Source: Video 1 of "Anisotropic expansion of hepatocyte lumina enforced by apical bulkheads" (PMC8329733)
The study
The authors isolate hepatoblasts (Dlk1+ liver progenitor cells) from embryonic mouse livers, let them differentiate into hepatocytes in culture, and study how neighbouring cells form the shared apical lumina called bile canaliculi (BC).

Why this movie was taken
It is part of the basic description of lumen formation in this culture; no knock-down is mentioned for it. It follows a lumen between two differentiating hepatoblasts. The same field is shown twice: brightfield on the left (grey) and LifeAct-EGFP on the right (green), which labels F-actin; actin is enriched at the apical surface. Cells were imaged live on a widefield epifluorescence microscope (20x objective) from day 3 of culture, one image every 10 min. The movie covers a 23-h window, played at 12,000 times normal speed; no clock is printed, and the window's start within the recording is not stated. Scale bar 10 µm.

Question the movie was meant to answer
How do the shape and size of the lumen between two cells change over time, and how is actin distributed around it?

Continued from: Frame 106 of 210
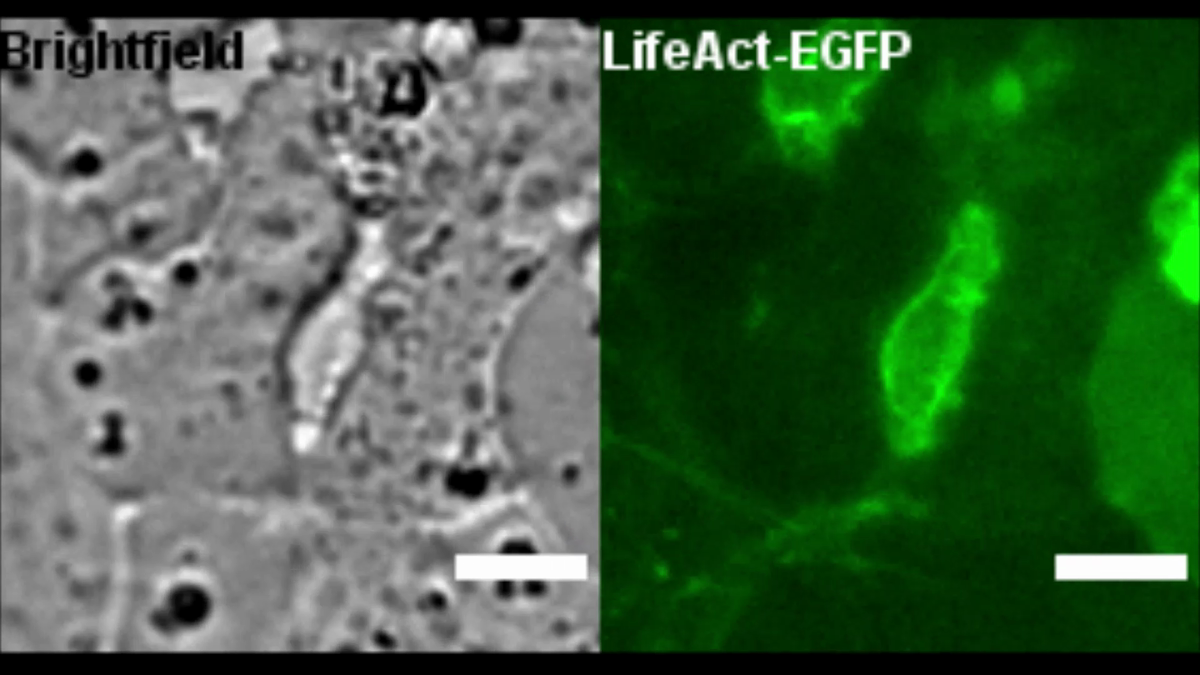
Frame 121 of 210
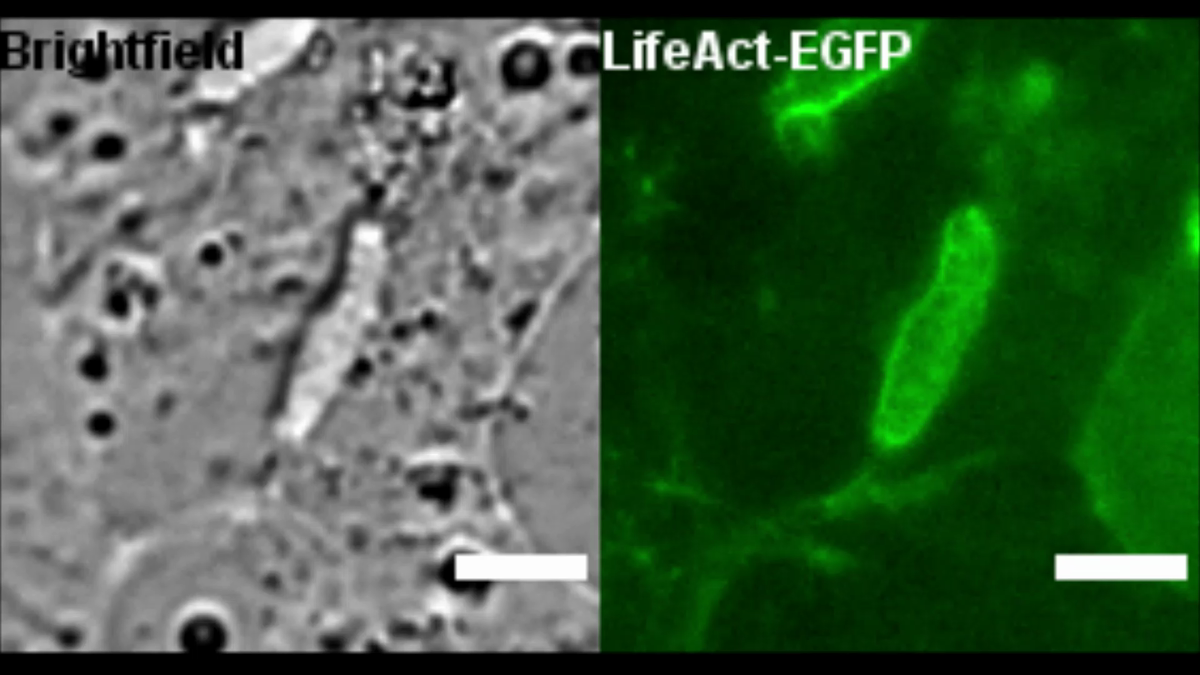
The canaliculus is evening out into a gently tapered tube, so the beading was reversible, not a step toward division. Over about 100 minutes its F-actin outline stays near 19–20 µm long, while the middle slims from a little over 6 µm to about 5.5 µm and the upper arm widens from about 4 to nearly 5 µm. In brightfield, the waist opens and the notch above the lower bead fades. The total outline area hardly changes, so fluid moving from the wide middle into the upper arm would explain this and supports one connected lumen, though depth changes are not excluded.

A bead-like upper tip appears late, then merges smoothly. The projections at the waist shorten early, roughen again midway and are gone by the end, which favours transient outpockets or actin spikes. The rim is now more even on both sides, so cortical tension is probably more balanced, with fine actin mesh over the lumen.

Below, the actin bundle meets the lower tip again through a thin line along the contact. This renewed link could help anchor that end, although the tip does not advance.

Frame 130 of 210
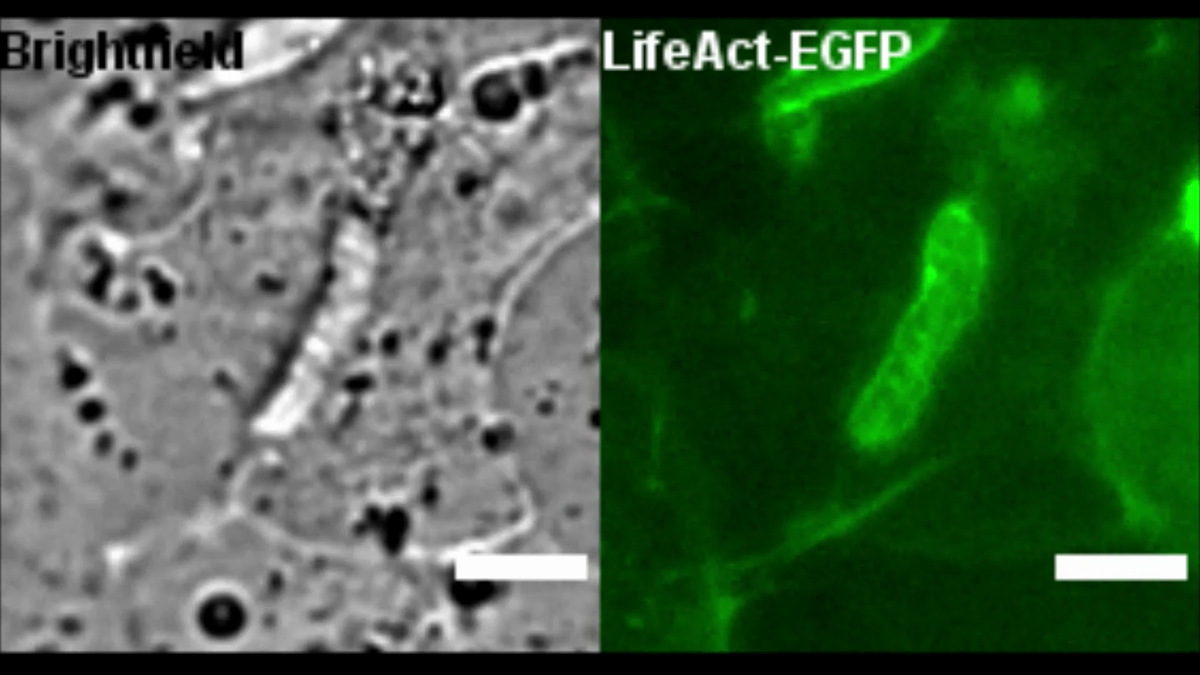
The canaliculus is passing width from its middle to its ends while its wall becomes cross-structured again. Over about an hour its F-actin outline stays near 20 µm long and its area hardly changes, so fluid entry and loss, and membrane addition and removal, are probably close to balanced. Within that steady size the middle narrows from about 5.5 to 4.6 µm, while the upper segment widens to just over 5 µm and the lower end blunts and broadens. Fluid squeezed from the middle toward both ends would explain this, and supports an open lumen. The lower end also swings a couple of micrometres toward one cell, tilting the tube slightly.

By the end, fine, closely spaced dark bands cross much of the refractile lumen, clearest in the last few minutes, and patchy actin mesh overlies it. New shallow apical folds like those of the earlier laddered stage would explain this, and could help draw in the middle. Wrinkling or a small focus change remains possible, and no compartments are shown.

The actin bundle below thins into a straighter line and pulls away with the next cell's border, losing its link to the lumen tip. The tip does not follow, so that link was not a lasting anchor.

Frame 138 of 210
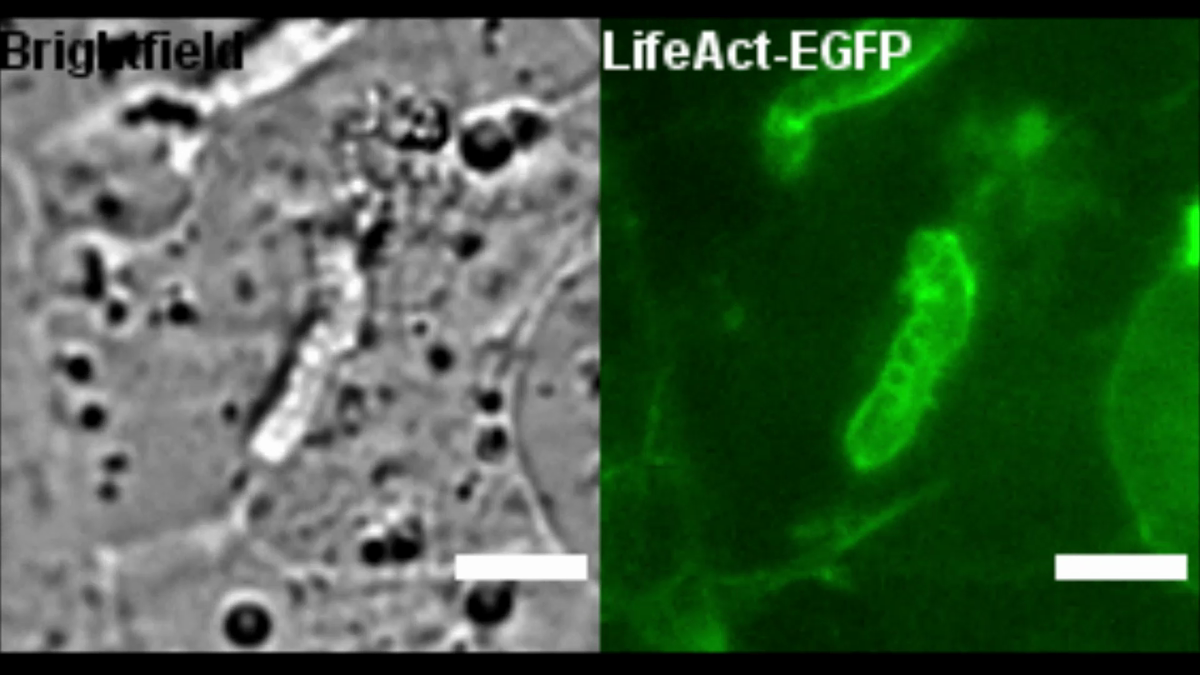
The canaliculus is reorganising its wall rather than growing. Over about 50 minutes the fine F-actin mesh resolves into a chain of small loops, each about 1–1.5 µm across, strung mainly along one side of the middle segment. They are hinted at early, recognisable by midway and sharpest at the end, next to bead-like divisions in the refractile lumen. This supports real apical folding over the focus change considered earlier. The loops are probably pockets between shallow folds, although actin-coated outpockets or vacuoles could look similar. They do not show sealed compartments.

The upper third also bends. A notch deepens on the loop-bearing side, with actin concentrated there, and the refractile lumen kinks but still looks continuous. Local contraction could produce this, or displacement by the shifting cells. The outline shortens slightly, from about 20 to 19 µm, probably mostly through bending, so clear fluid loss is not shown. The lower actin bundle frays but stays separate from the tip.

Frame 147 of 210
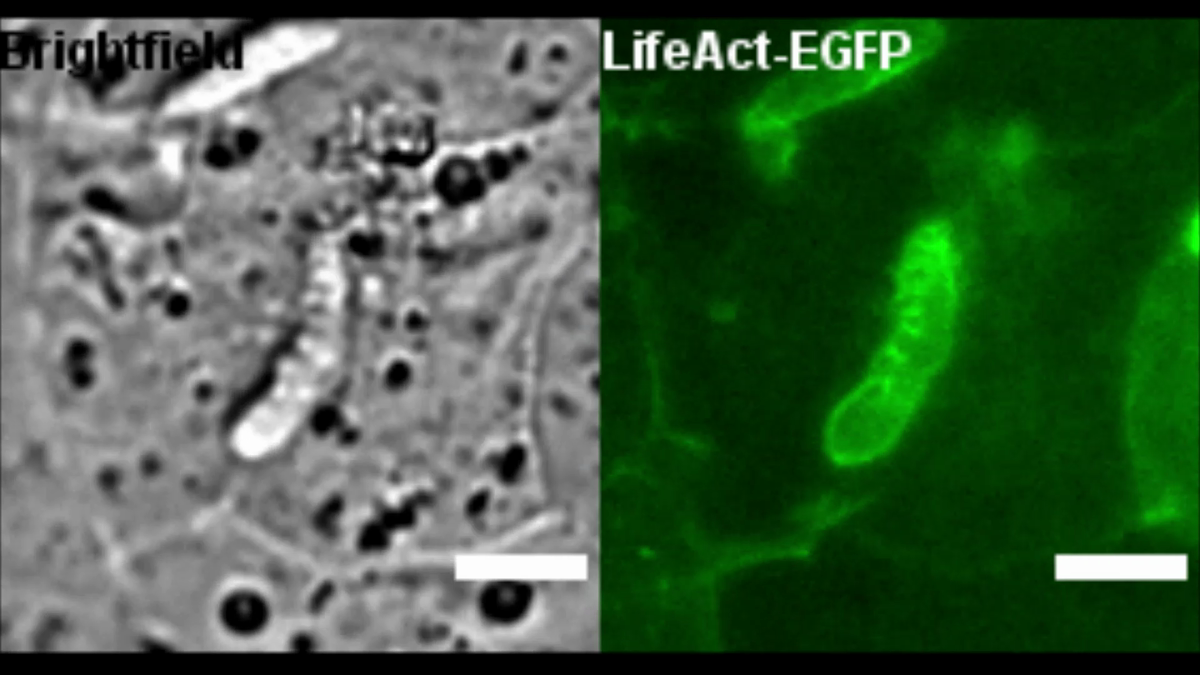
The canaliculus is dividing its wall into two different regions while keeping its length near 19–20 µm. Over about an hour, the chain of actin loops spreads along the tube as closely spaced transverse ribs. These match dark bands in the refractile lumen, which strengthens the case for repeated apical folds. The kink in the upper third relaxes early, so it was not a lasting constriction.

The lower end was already the least folded part. Fine ribs reach partway into it midway, then clear, and late in the interval it swells modestly, from about 5 to 5.6 µm wide, into a smooth, thin-rimmed bulb bounded above by an actin arc. Fluid pressure probably spreads the wall where cross-folding is weak. That fits the idea that folds resist widening, but the difference from the ribbed region is small, and fluid shifting from the upper segment could contribute. The refractile lumen still looks continuous past the arc, so a sealed compartment is not shown.

Brief side projections along the upper segment are probably small outpockets. The tip there tapers midway, then blunts again without advancing.

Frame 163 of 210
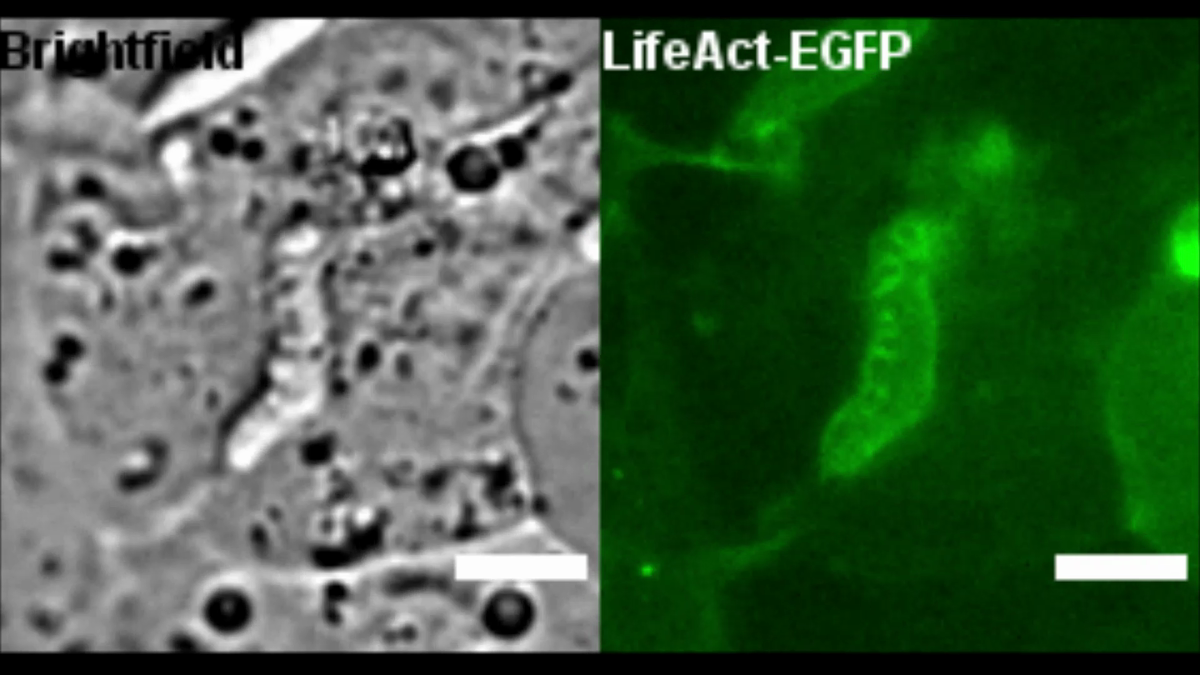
The canaliculus is filling its middle as the swollen lower bulb subsides. Over about 1 h 45 min its length stays near 20 µm. The bulb first elongates and then, from about midway, loses its bounding actin arc and tapers to a point, while the middle widens from roughly 5 to 5.8 µm. Fluid returning from bulb to middle would explain part of this and favours an open connection. The outline and the refractile lumen also cover slightly more area by the end, so some net growth is probably resuming, as width rather than length. A change in depth could also narrow the tip.

The transverse ribs sharpen early, with matching dark bands in the refractile lumen, then persist mainly along the inner side of the bend. By the end many look like small loops or dots. The opposite wall stays smooth and bows outward. The folds may be deeper on one cell's side. Alternatively the lumen may be tilted, so that folds shared by both cells are seen along one edge; tilted canaliculi are common in this type of culture (PMC9930133).

Below, actin briefly gathers into bright foci and then draws out into a line reaching the tip again. The tip's pointed shape suggests pulling along the contact, but it hardly advances.

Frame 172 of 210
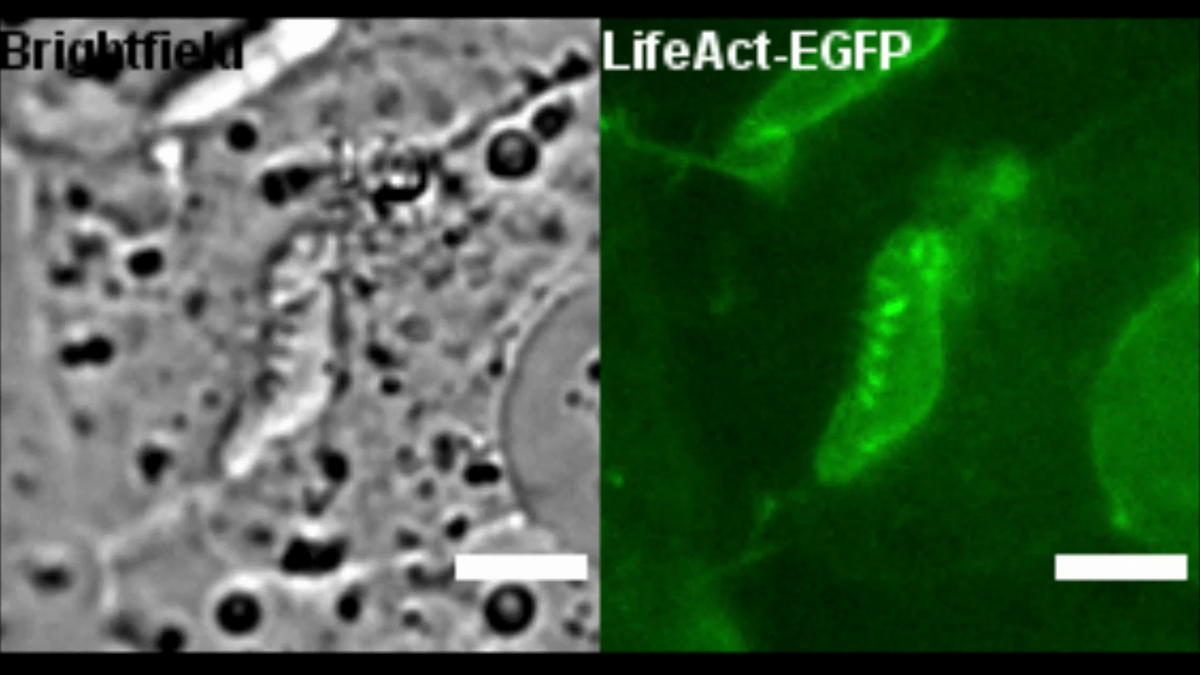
The canaliculus is now clearly two-sided: folds concentrate along one wall, while the opposite wall is smooth and bows outward. Within about 20 minutes the faint loops and dots along the folded side sharpen into a comb of short, actin-rich bars, which persist for the rest of the hour. Matching dark notches enter the refractile lumen from that side but stop partway, leaving an unbroken bright channel beside the smooth wall. This supports a lumen still open along its length, although widefield could miss thin folds that reach across. Whether one cell makes most of the folds, or a tilted lumen shows shared folds edge-on, cannot be told.

The middle widens only slightly, from roughly 5.8 to just over 6 µm, as the smooth, thin-rimmed wall bows outward, with length still near 20 µm. Pressure probably deforms this less reinforced wall more easily, while the folds stiffen the other, but rotation of the tube could contribute. The lower arm is narrow and pointed in brightfield, so fluid shifting toward the middle may account for some of the widening.

At the upper end, actin brightens and a strand reaches toward a neighbouring patch late on, without visible extension of the lumen.

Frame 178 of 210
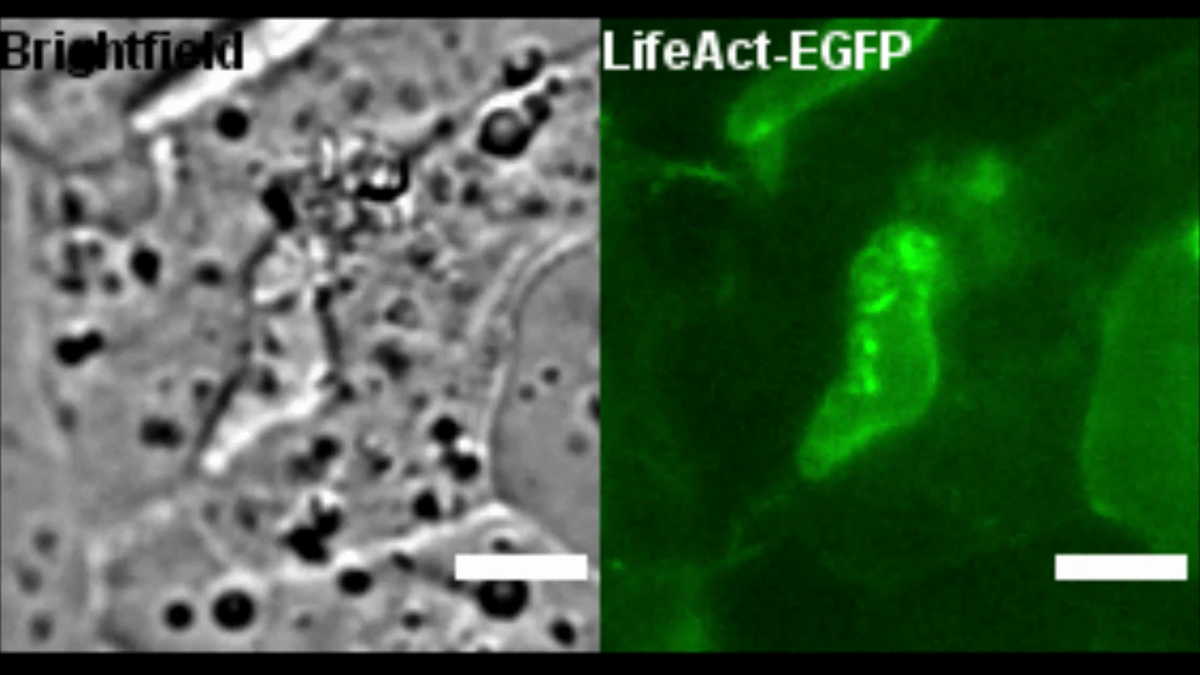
The canaliculus is remodelling its folded wall, trading the regular comb for a few coarser infoldings. The bars persist for roughly the first 10–15 minutes of this 40-minute interval, then give way to scattered actin dots along the middle. In brightfield, the fine notches are replaced by a few larger dark ones on the same side. Neighbouring folds may have merged or some flattened as actin turned over; widefield cannot tell which.

The largest remaining fold lies below the upper segment, where an oblique actin bar matches a dark notch. Above it, the lumen rounds into a lobe with loop-like actin inside, so local contraction may be partly isolating this end. A refractile path still seems to pass beside the smooth wall, and a sealed compartment is not shown.

Length stays near 20 µm and the middle near 6 µm wide while the bend sharpens. The smooth wall keeps its bulge without the comb opposite, so regular ribs are not needed to hold this shape over tens of minutes. The strand at the upper end fades without lumen extension.

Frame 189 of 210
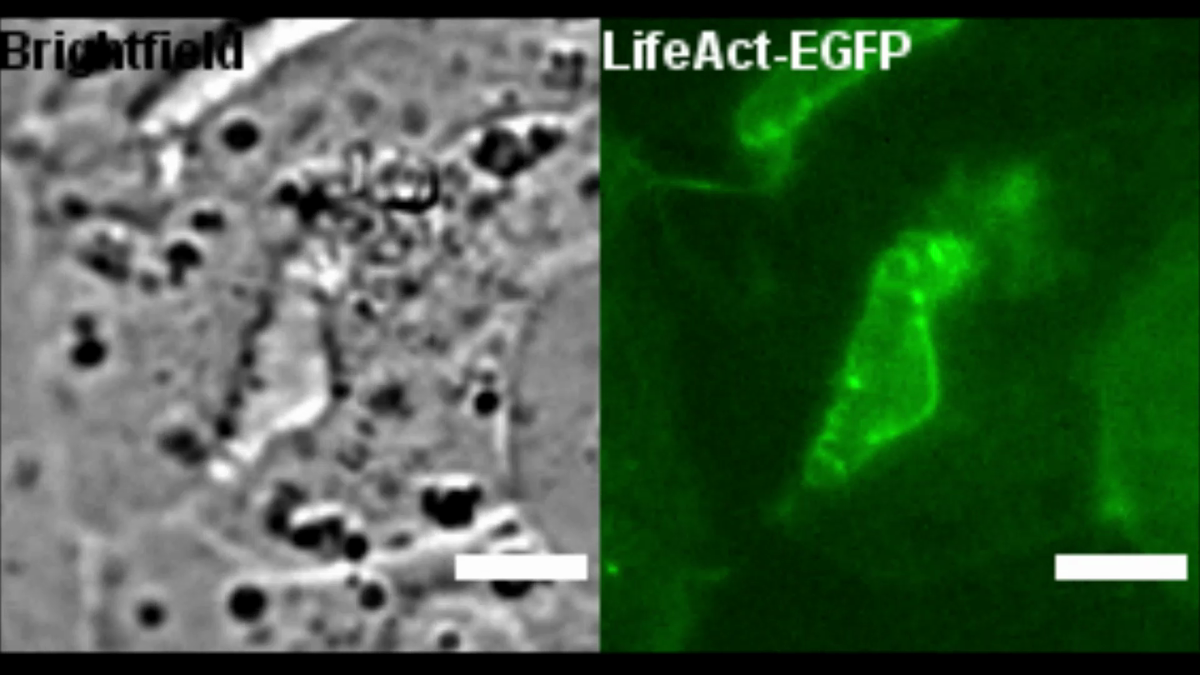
The canaliculus is swelling in its middle and clearing the folds there, while becoming more cross-structured at both ends. Over about 70 minutes, the coarse notches along the inner wall persist for most of the interval, then shrink in the last 20 minutes or so, leaving an actin rim with small spots. As they go, the concave wall straightens and the middle fills into a broad wedge, nearly 8 µm across at its widest. Pressure flattening the infoldings would explain this, and it fits the idea that folds resist widening, although depth changes could contribute.

From midway, actin ribs appear across the narrow lower arm and its refractile lumen becomes beaded. The upper lobe narrows into a densely barred, poorly refractile end that leans toward the neighbouring actin patch. Fluid squeezed from the ends may be helping to fill the middle. The outline as a whole covers about a tenth more area, so fluid entry is probably contributing too. Closure is not shown at either end.

The bulging wall's rim sharpens late, especially at its lower corner. The cortex is probably being reinforced there, unless focus has shifted, so this wall may not stay the softer side.

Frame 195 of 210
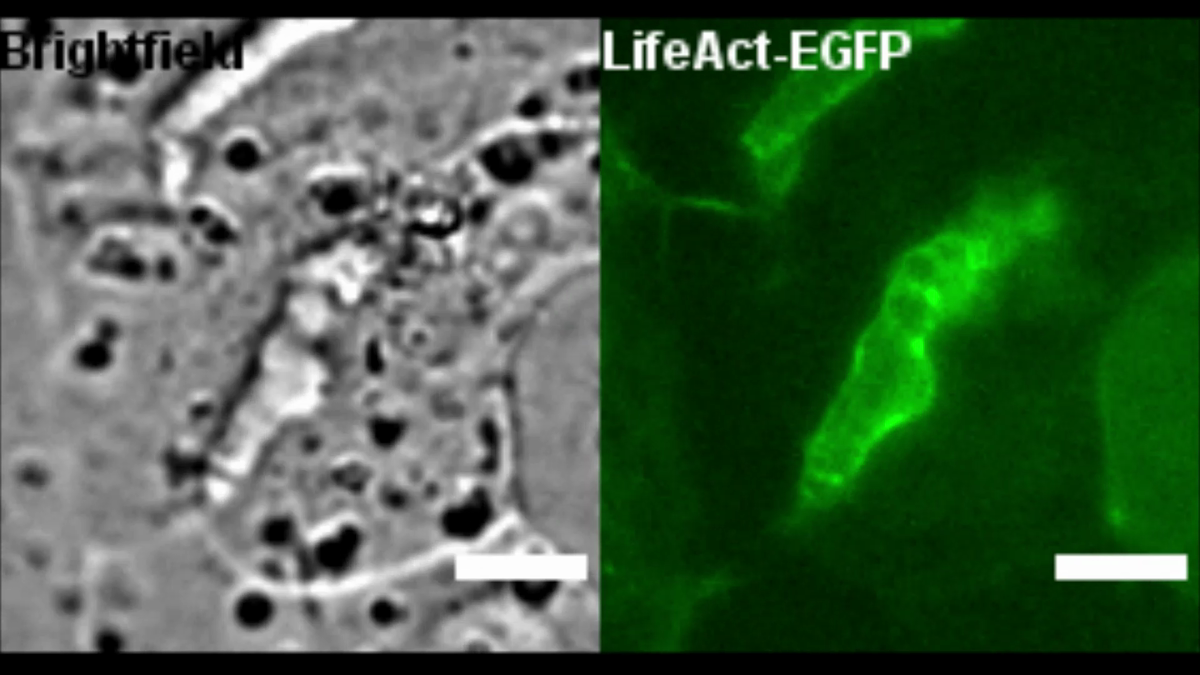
The canaliculus is beginning to draw in its swollen middle and is reopening its upper end. Over about 40 minutes the upper shoulder of the wedge narrows first, while the remaining bulge stays near 8 µm for the first 20 minutes and then falls to about 7 µm. The upper lobe, poorly refractile before, brightens and lengthens toward the neighbouring actin patch, and late on a rounded bead appears between two actin-rich constrictions. Contraction of the middle pushing fluid upward would explain this and favours a connected lumen, although a depth change could contribute and sealing at the constrictions is not excluded.

The previously bulging wall now moves inward. Its actin rim thickens at the lower corner and its lumen edge becomes scalloped by the end, which supports the earlier suggestion that its cortex was being reinforced. New folds are therefore probably arising on the once-smooth side, while the lower arm keeps its ribs.

Ribbed actin now runs almost continuously into the neighbouring patch. This could be tube extension or a lumen approaching fusion, but no shared refractile space reaches through it.

